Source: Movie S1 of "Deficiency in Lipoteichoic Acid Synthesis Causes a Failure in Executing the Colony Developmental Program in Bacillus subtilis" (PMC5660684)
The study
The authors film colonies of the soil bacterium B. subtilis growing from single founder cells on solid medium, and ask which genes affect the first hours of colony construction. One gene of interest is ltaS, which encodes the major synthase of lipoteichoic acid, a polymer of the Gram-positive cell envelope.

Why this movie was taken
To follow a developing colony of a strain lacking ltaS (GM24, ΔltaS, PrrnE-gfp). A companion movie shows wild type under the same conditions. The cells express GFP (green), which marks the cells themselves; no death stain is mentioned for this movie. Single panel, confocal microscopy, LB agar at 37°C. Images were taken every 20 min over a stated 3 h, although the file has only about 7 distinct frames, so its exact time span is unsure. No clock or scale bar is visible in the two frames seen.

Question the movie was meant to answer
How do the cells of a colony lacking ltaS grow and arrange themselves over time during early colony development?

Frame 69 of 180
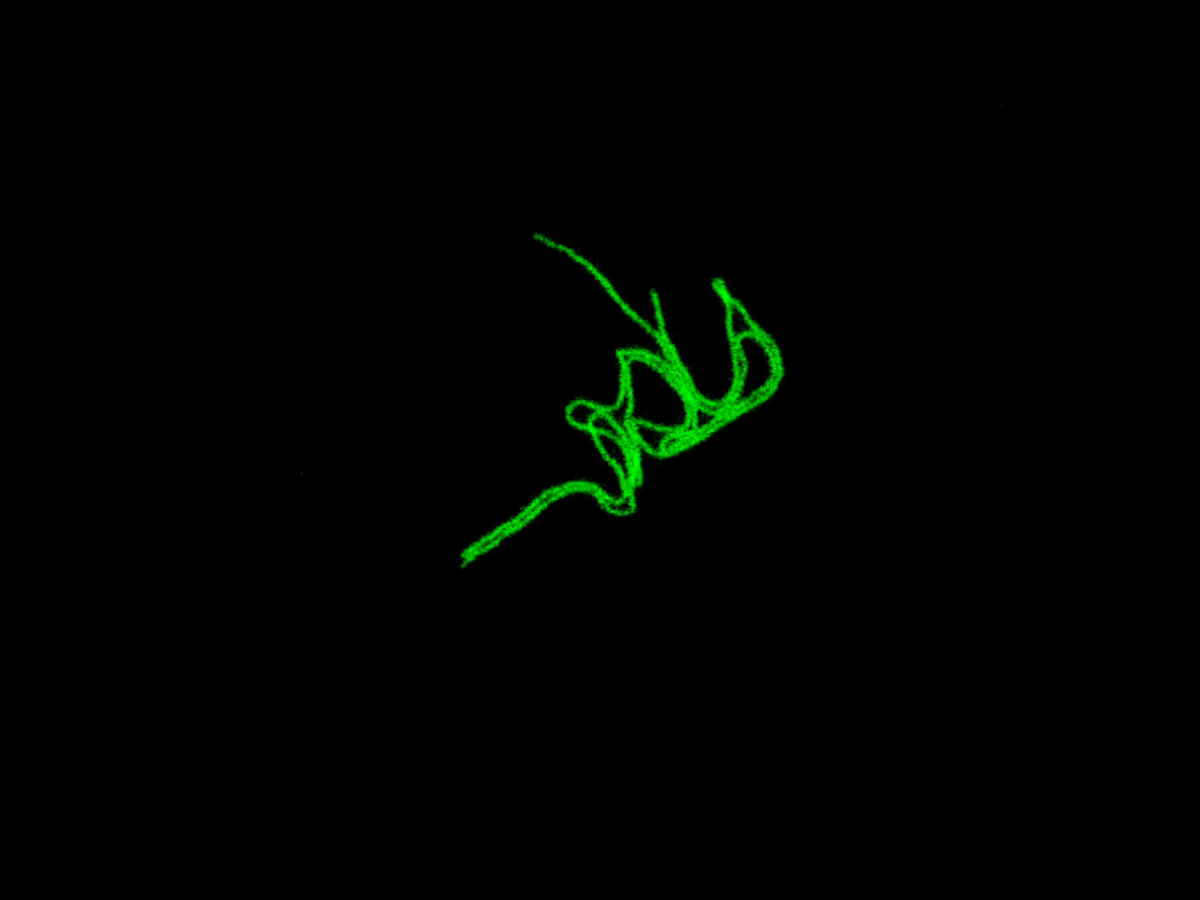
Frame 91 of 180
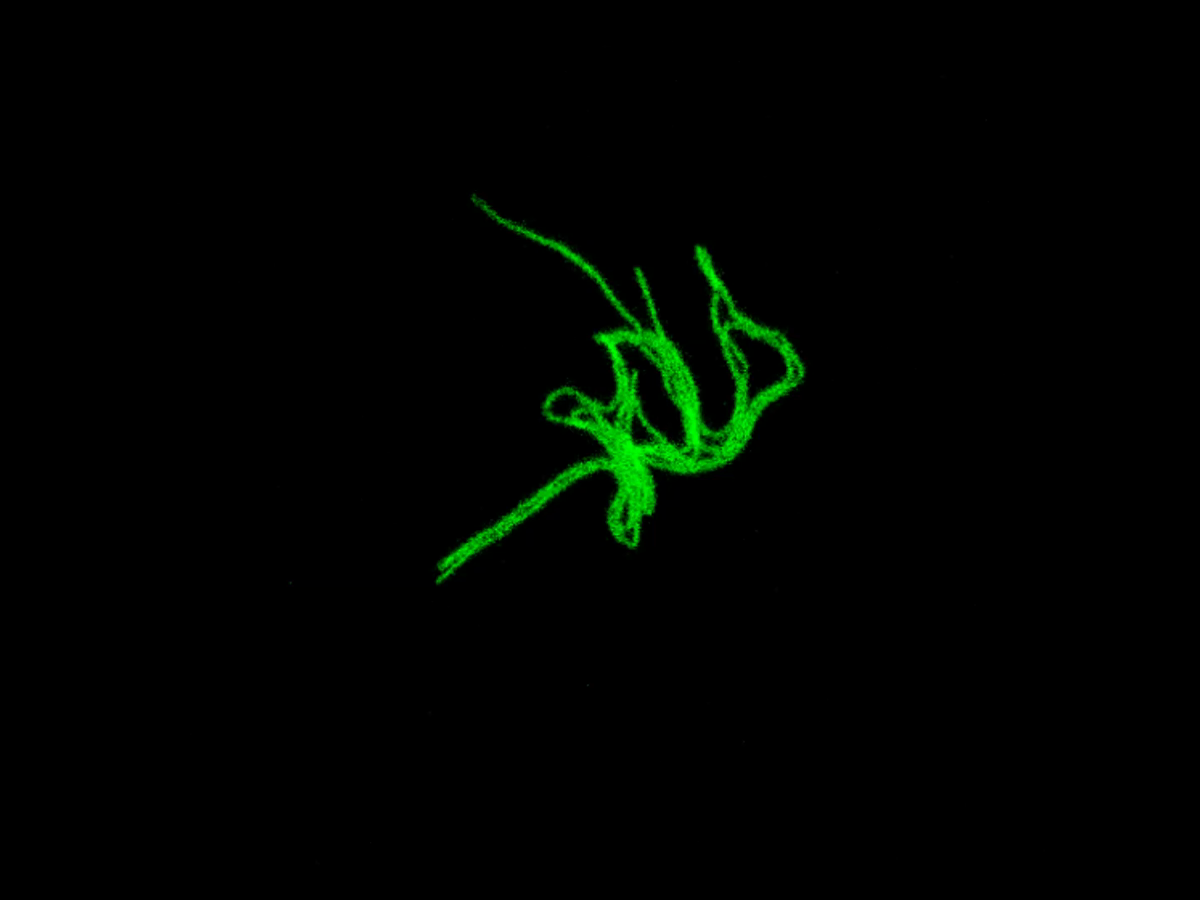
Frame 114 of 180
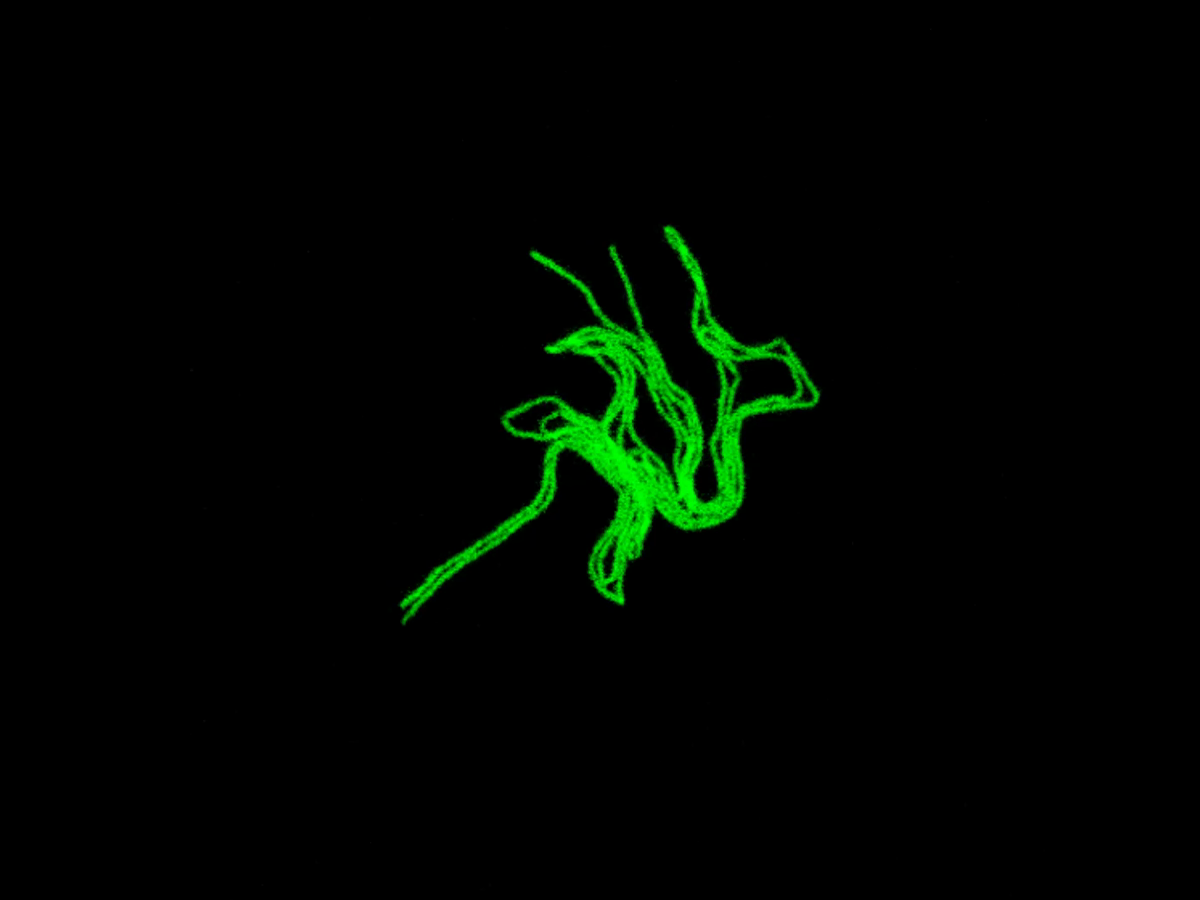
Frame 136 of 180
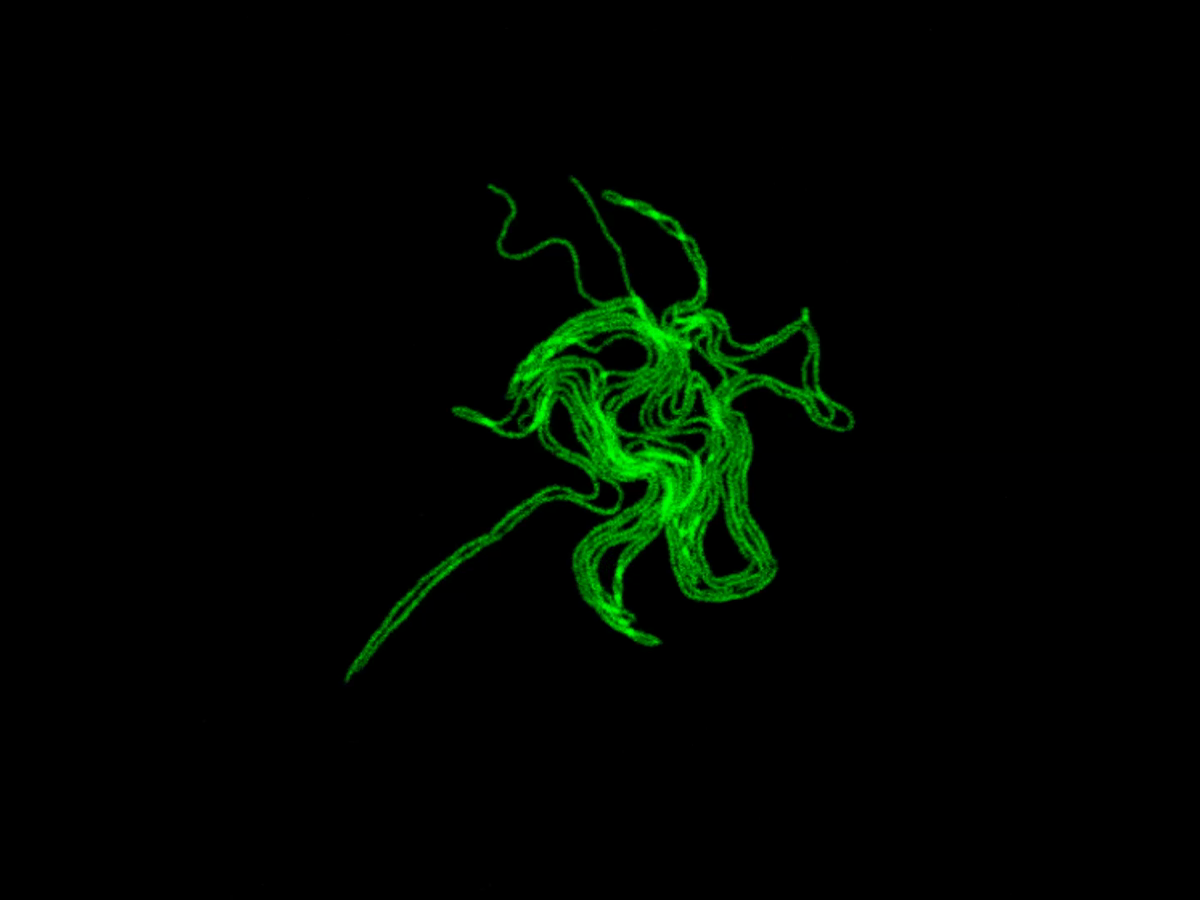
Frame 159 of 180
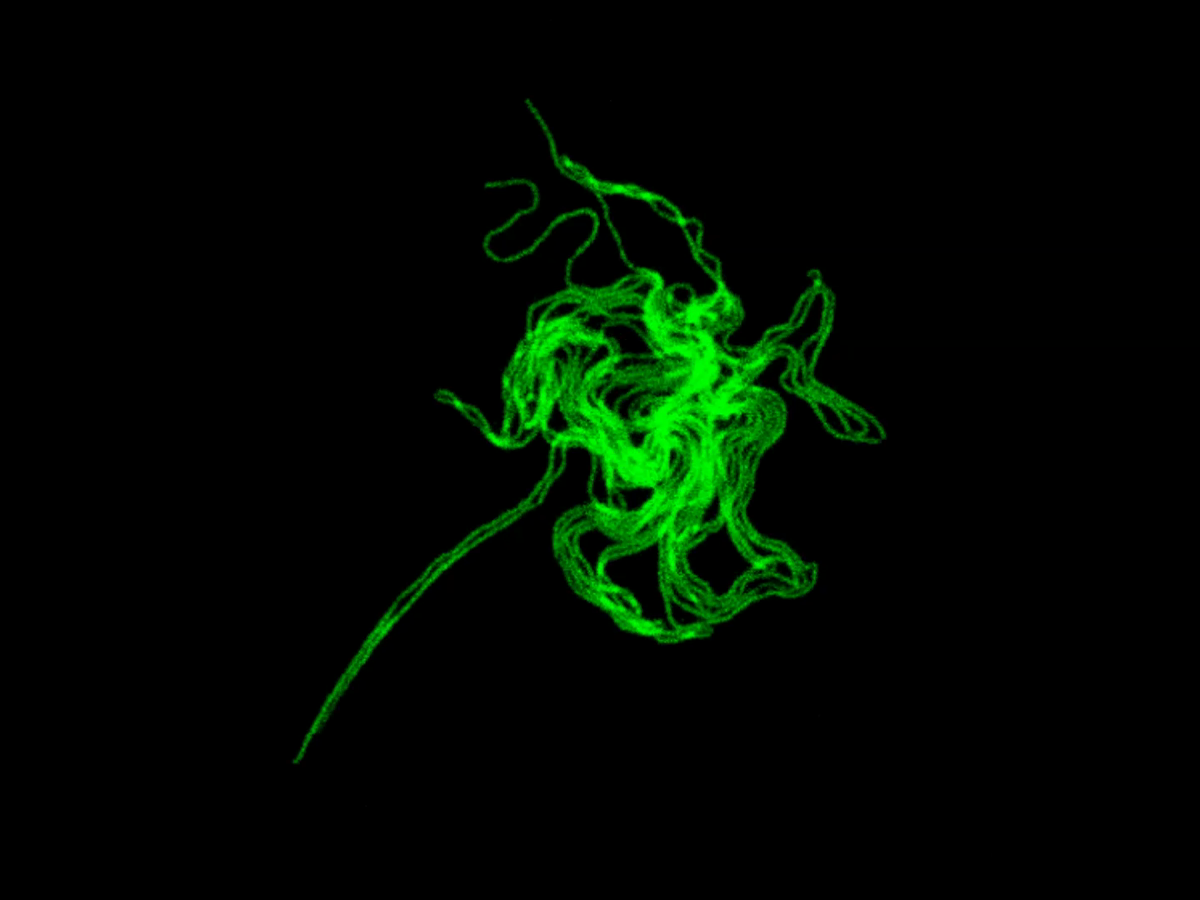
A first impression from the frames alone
The shortened strand may be buckling against a dark dead remnant still lying ahead of it. Frames: after losing its end the strand grows again, but it becomes wavy by frame 136 and forms broad meanders by frame 159. Its visible tip stays almost fixed from 136 to 159, close to where the lost tip lay in frame 91. The neighbouring thin end moves outward nearly straight over the same interval. Inference: GFP-negative cell bodies may remain attached or stuck to the agar. A dead segment cannot elongate but still adds drag, so living cells behind it would be compressed and meander. Released cell contents could also glue the tip down. Either would let local death reshape the colony mechanically. The match in position could be coincidence, because small field drift was not corrected.

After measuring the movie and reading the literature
Living chain bends behind its dead end
In a bacterial colony lacking an envelope polymer, one cell chain lost its glowing end, kept growing, and folded into waves while its new tip stopped advancing; sister movies show that dead ends can stay attached as dark stubs, but whether a stub causes the folding is untested.

Bacillus subtilis founders grow as chains of cells whose arms slide outward over agar. What cannot be tested comes first: this movie has no transmitted light or death stain, so a dead remnant ahead of the strand is not seen, and no movie here compares a dead tip with a cleanly cut one.

In this colony lacking ltaS, one strand (A, 1 of 1) lost its outer part between two images. Its green length rose to 213 px, fell to 113, then reached 229 and 347; arc/chord went from 1.02 to 1.42 and 2.65, and in the last interval its tip moved 3 px. A neighbour grew about 1.5-fold per image, stayed straight, and moved its tip about 89 px. The observation is real. The match with the former tip site is weak: 16-19 px, within the local displacement per image. The tip also advanced 79 px before stopping, so any remnant was not then a fixed wall.

Sibling movies with transmitted light and propidium iodide show that dead ends stay attached and dark in 3 of 3 arms examined. After end loss or death, the last 60 px were bent in 4 of 8 tracings, covering 3 of 4 arms including A. With intact ends they were bent in 0 of 16 tracings, nine of them wild type. These are hand-picked, non-independent tracings at different scales.

Several results go against a causal stub. Half the post-death tracings are straight. Movie 4's right arm stayed straight for two images after death, and its left arm was straight in the first. Movie 7's bends had begun before visible death, and part of its increase comes from the measuring window moving inward. The paper says chains curled even where no death was monitored, as Figures 5C and S4C show. From f114 to f136 A also lengthened faster than its neighbour, so strand may have been pushed out from behind.

Growing chains buckle from friction alone (PMC6533293), so poor outward sliding by the mutant could give much of the same picture. A stub adding resistance is plausible, about even odds, but its mechanism is inferred.

The source paper reports tip death, failed extension and curling, and its Figures 4, 5 and S4 show attached dead ends. In the text read it does not propose that a dead end bends the living chain. What is left as new is that link and a small count supporting it: a modest new case of known buckling mechanics. Killing tips in place versus cutting them off would decide it.

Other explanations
1. Friction buckling plus the mutant's general curling, tip death irrelevant (about 35%). For: wild-type and mutant arms with intact tips buckle farther back; the paper says chains curled where no death was monitored (Fig 5C; S4C); growing chains buckle under friction alone (PMC6533293). Against: 0 of 16 intact ends measured here bend within 60 px of the tip, and B stays straight. The measured set omits the two published exceptions.
2. Extra strand pushed out from the colony behind (contributory, about 40% that it adds; not exclusive). For: A lengthens 2.03-fold from f114 to f136 against 1.55-fold for B. Against: the base is hand-set.
3. Lysed contents glue the tip down (about 8% alone). A's last limb swings about a fixed tip, which fits; nothing here separates glue from a stub.
4. End out of focus in f114 and not lost (about 5%). For: outer part dim in f91. Against: an intact A should be near 480 px in f136; 229 is seen.
5. Drift or zoom (under 3%). B grows steadily and moves outward in the same images.

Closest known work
PMC5660684 (source, opened): same strain and event; tip death limits reach, chains curl, attached dead ends visible. Left over: the dead-end-as-brake idea and a count of near-tip bending.
PMC6533293 (opened, passages on buckling and friction): nearest known mechanism. Growing B. subtilis chains buckle by compressive stress building from tip to centre; viscous drag alone gives global buckling, uniform friction can localize it. No dead tip as an end load in the passages read.
PMC5856753 (not opened, abstract opening only): polar adhesion causes tension that shapes E. coli and P. aeruginosa microcolonies; not death or chains.
PMC11178357 (not opened, abstract opening only): self-buckling of gliding cyanobacterial filaments; propulsion, not growth.
Mamou et al. 2016 (cited in source, not found by search, not opened): killing Y-arm tip cells gave small colonies with limited arm extension (as described). Its images could already show this effect.
A biofilm paper on local cell death focusing forces is remembered only; searches did not return it.

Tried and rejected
Position match as evidence: rejected, 16-19 px is within local displacement. Fixed wall from f114 to f136: rejected, the tip advanced 79 px. Faint remnant in green: none seen, uninformative because GFP is lost on death. Zoom change: rejected by B's steady growth. The first-bend detector missed A's obvious bends in f136 (returned None), so it was dropped; last-60-px arc/chord does detect A. Whole-colony registration is confounded by growth and used only as a rough bound. Movie 3 has too few clear arm ends. Corrected from the first draft: the tip distance (19 px, not 21), and a stray phrase about calcium that had no basis.

